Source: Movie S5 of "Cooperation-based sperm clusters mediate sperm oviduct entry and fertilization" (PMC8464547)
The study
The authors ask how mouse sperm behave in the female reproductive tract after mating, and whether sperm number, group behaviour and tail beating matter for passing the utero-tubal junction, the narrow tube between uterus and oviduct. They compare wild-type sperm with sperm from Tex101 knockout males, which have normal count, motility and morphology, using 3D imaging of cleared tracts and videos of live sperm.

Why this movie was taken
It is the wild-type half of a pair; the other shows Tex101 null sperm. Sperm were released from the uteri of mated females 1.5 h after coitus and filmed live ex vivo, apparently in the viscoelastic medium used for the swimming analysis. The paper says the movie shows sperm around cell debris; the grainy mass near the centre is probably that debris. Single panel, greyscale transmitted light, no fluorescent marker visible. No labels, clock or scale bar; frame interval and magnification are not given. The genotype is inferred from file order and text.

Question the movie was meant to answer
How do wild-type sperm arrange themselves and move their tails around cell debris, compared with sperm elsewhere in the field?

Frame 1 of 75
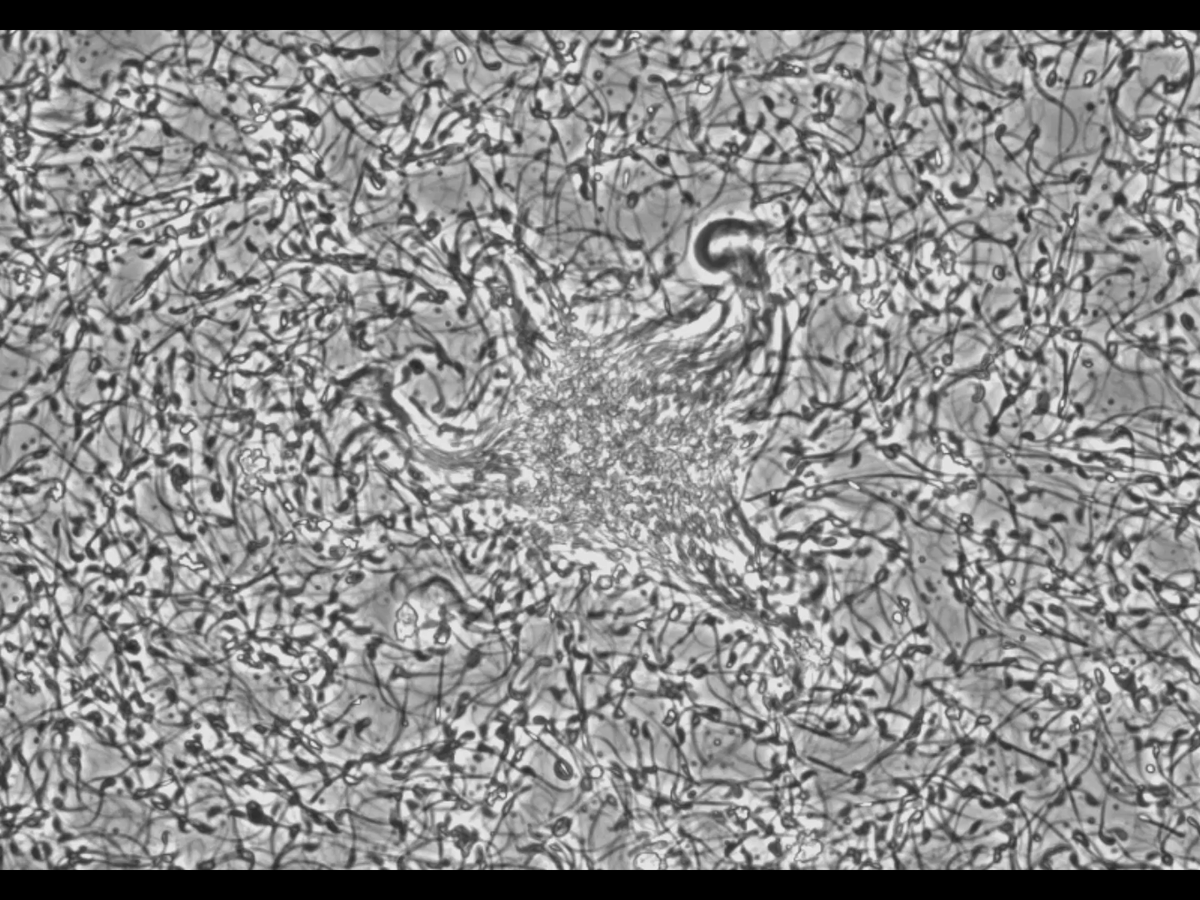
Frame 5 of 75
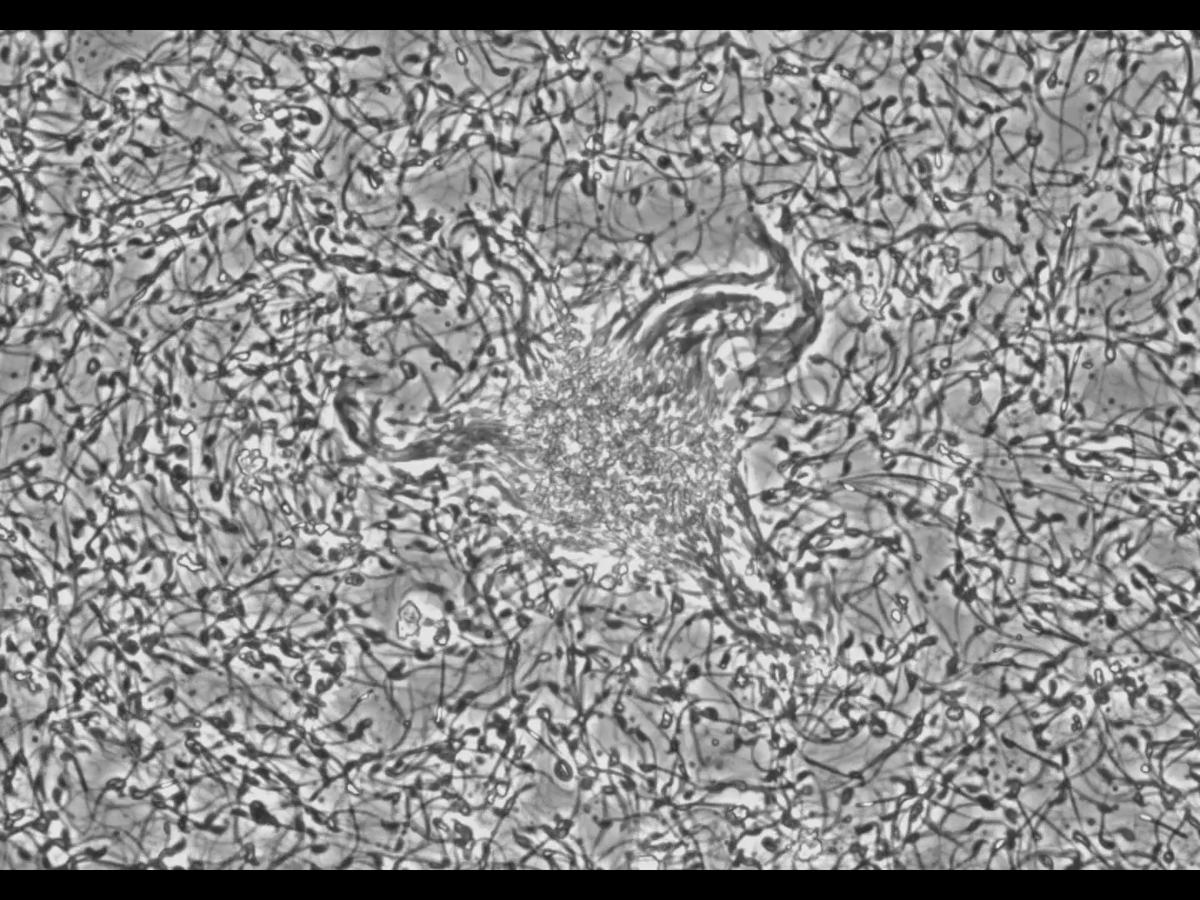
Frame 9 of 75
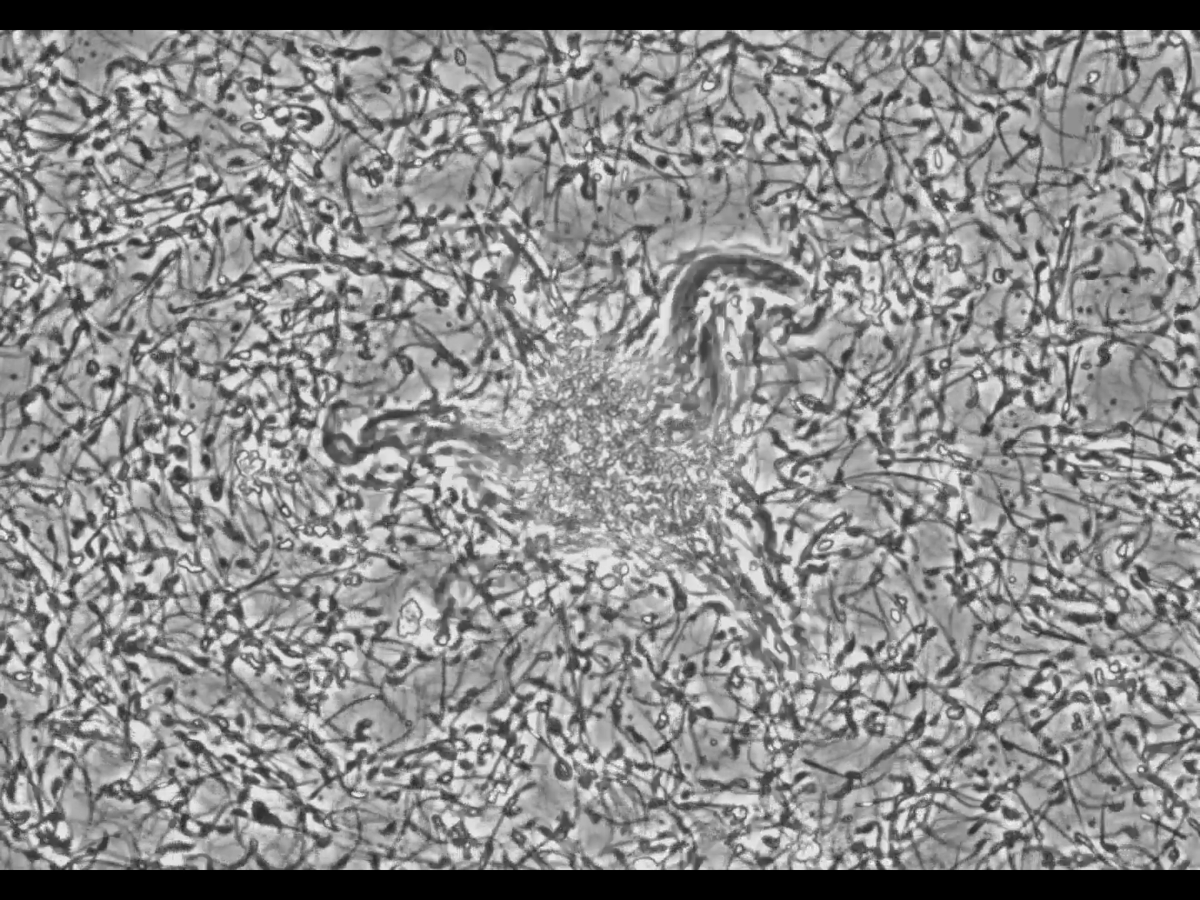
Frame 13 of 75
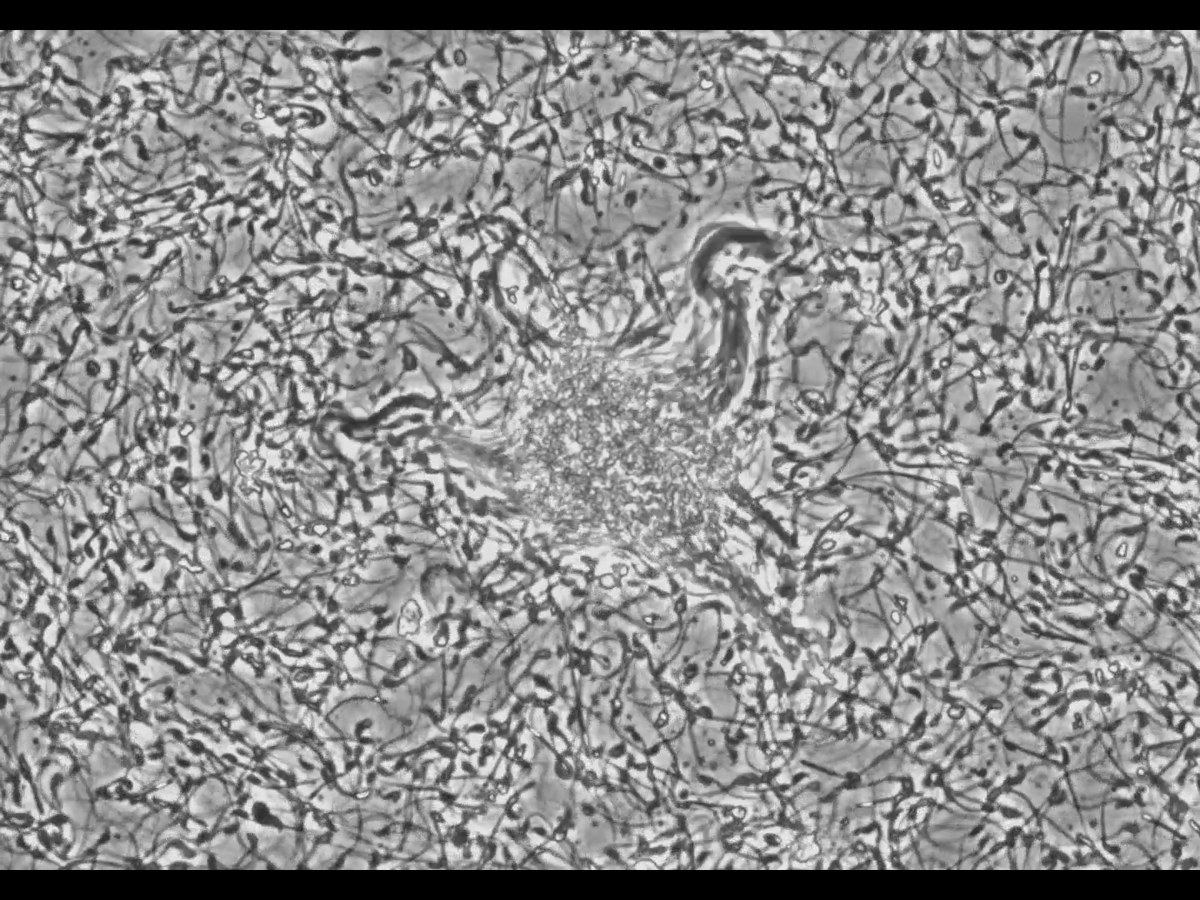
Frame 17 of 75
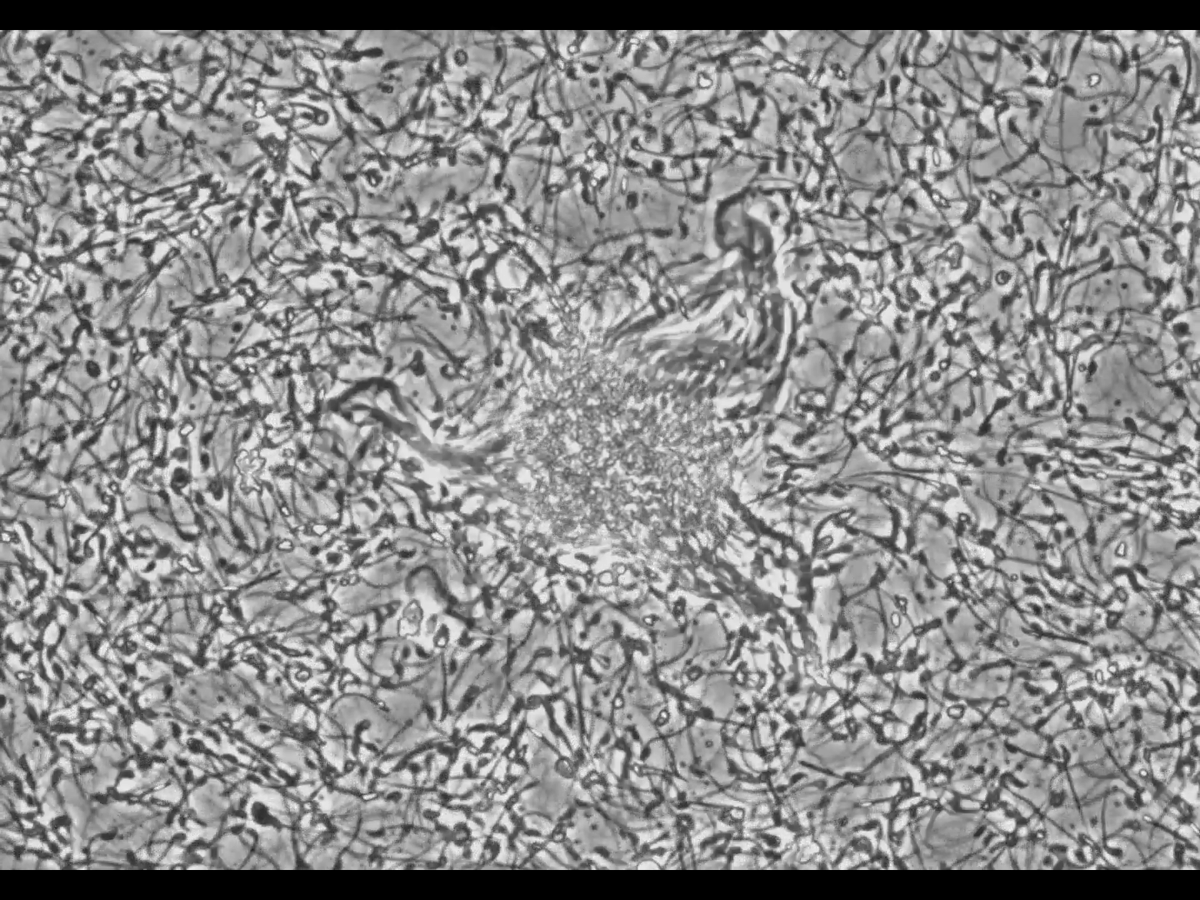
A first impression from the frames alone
Sperm groups on one shared mass keep internal synchrony but beat at different rates. Seen: the upper-right bundle repeats its stroke about every 13-16 frames. The lower-right bundle does so about every 19 (matching phases near frames 29, 48 and 67), and the left about every 16-17. The two right-hand groups drift through each other's phases for the whole movie. Established: nearby flagella can synchronize through fluid or contact, and lock only if coupling exceeds their rate mismatch. Inference: coupling is strong within a bundle, but the shared mass and intervening fluid transmit too little force to lock neighbouring bundles. Bundle rate may be a collective property set by tail number, packing or anchorage. The background mentions group behaviour but does not explain several clocks on one mass.

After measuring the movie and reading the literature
Sperm bundles on one clump keep separate rhythms
On one lump of debris in one movie, mouse sperm tails beat together within a bundle, but three of the four bundles kept clearly different rates, so the whole mass did not beat as one unit.

Sperm from the uterus surround a lump of debris with their tails outward. The paper says of this movie that all the tails wave in a synchronized manner and give one strong push. I asked whether the mass has one rhythm.

In this one mass it does not. The cause could not be tested: there is no second wild-type mass, no perturbation, no rate for a bundle alone and no known frame rate. Following the sideways sweep of tails round the mass, the upper-right bundle repeats every 14.0 source frames, the left every 16.8 and the lower right every 19.9, with intervals that do not overlap. The small upper-left group, at 20.4, cannot be told from the lower right. Optical flow gives 14.0, 17.0, 19.6 and 20.4. Three dropped and two repeated frames do not change this, and 4 of 4 background circles give almost no rhythm.

Within a bundle the tails are nearly in step: 0.04 cycle of spread across the lower right, 0.18 across the upper right, with a border about ten degrees wide between them. Phase between these two runs by 1.4 cycles without locking. That steady drift is shown for one of six pairs. Drift involving the left bundle is uneven, and lower right and upper left show no net drift.

Some measurements limit the result. Only 41% of angles pass the rhythm cut at the best radius, few do farther out in the upper right, the left bundle loses its beat in mid movie, and the upper right is itself not steady, with cycles of 13-16 frames.

Each bundle shakes the nearby edge at its own rate, while a patch in the middle of the debris moves 0.01 px or less; the upper-right rhythm is almost absent at the lower-right edge. This suggests that the debris does not carry the beat across, though edge patches may include tail bases and compression could hide small motion. Weak fluid coupling is an inference from Volvox. Depth, drag or sperm condition could set the different rates.

The Tex101 null movie shows no bundles, but its sampling is too coarse for this test.

The paper reports synchrony but gives no bundle rates in the text, Fig 2 or supplement legends. Synchronized clusters are known in live mouse uterus, and frequency patches in ciliated epithelium. Nine searches found no report of several rates on one sperm-covered object. It is one well-measured example of a known kind, and it qualifies the paper's sentence for this mass only.

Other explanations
1. Dropped or repeated frames: rejected; raw and corrected clocks agree. 2. One rate with constant offsets: rejected for UR-LR by steady drift; LR-UL (1 of 6 pairs) is compatible with one rate. 3. Smoothing makes the plateaus: unlikely; smoothing is about 6 degrees, plateaus span 70-80 degrees, and optical flow agrees. 4. Noise: unlikely; 4 of 4 background circles gave 2-4% accepted points, at 22-30 frames, and 5% of far-field flow points pass, mostly slow. 5. Aliasing: unlikely; motion is smooth at 14-20 frames per cycle. 6. Different depth or nearness to glass changes drag and so rate: open, about 30%. 7. Different sperm condition between bundles: open, about 30%. 8. Weak intermittent coupling with slips involving L: open, about 15%. Items 6-8 explain the different rates and are not exclusive of local locking.

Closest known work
Nearest opened for sperm: PMC11584178 (passages), live mouse uterus, unidirectional clusters with synchronized beating. Same: synchrony inside a cluster. Differs: the passages seen give no several rates on one anchor. Nearest opened for the pattern: PMC9940908 (passages), zebrafish nasal cilia with stable frequency patches and only local synchrony. Same: local synchrony with rate patches. Differs: cilia on an epithelium. PMC4113993 (passages), Volvox flagella lock near and drift far; two held cells. PMC13031697 (passages), sperm bundles by mode decomposition; passages seen concern method. Abstracts only: PMC5466690 and PMC6197292 (sperm clustering in viscoelastic fluid), PMC4123693 (Peromyscus aggregates). Left as new: one measured example of sperm bundles on one object keeping different rates.

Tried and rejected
Two-harmonic fit gave a false 28-frame UR period; replaced by one-harmonic fits over 11-26 frames. The Tex101 null period test found nothing, but the same test found 4% of angles in wild type thinned by 2, 0% by 3 and 3% by 4, so its negative does not count; by eye the thinned wild-type kymograph keeps waves and the null one shows none. A lower-left group gave 19.5 at radius 130 and 23.0 at 150: not claimed. Free-sperm beat rates, tail counts and hertz were not measured. My first version said ten searches; it was nine, and it gave 85% to the weak-coupling cause, which was too high.

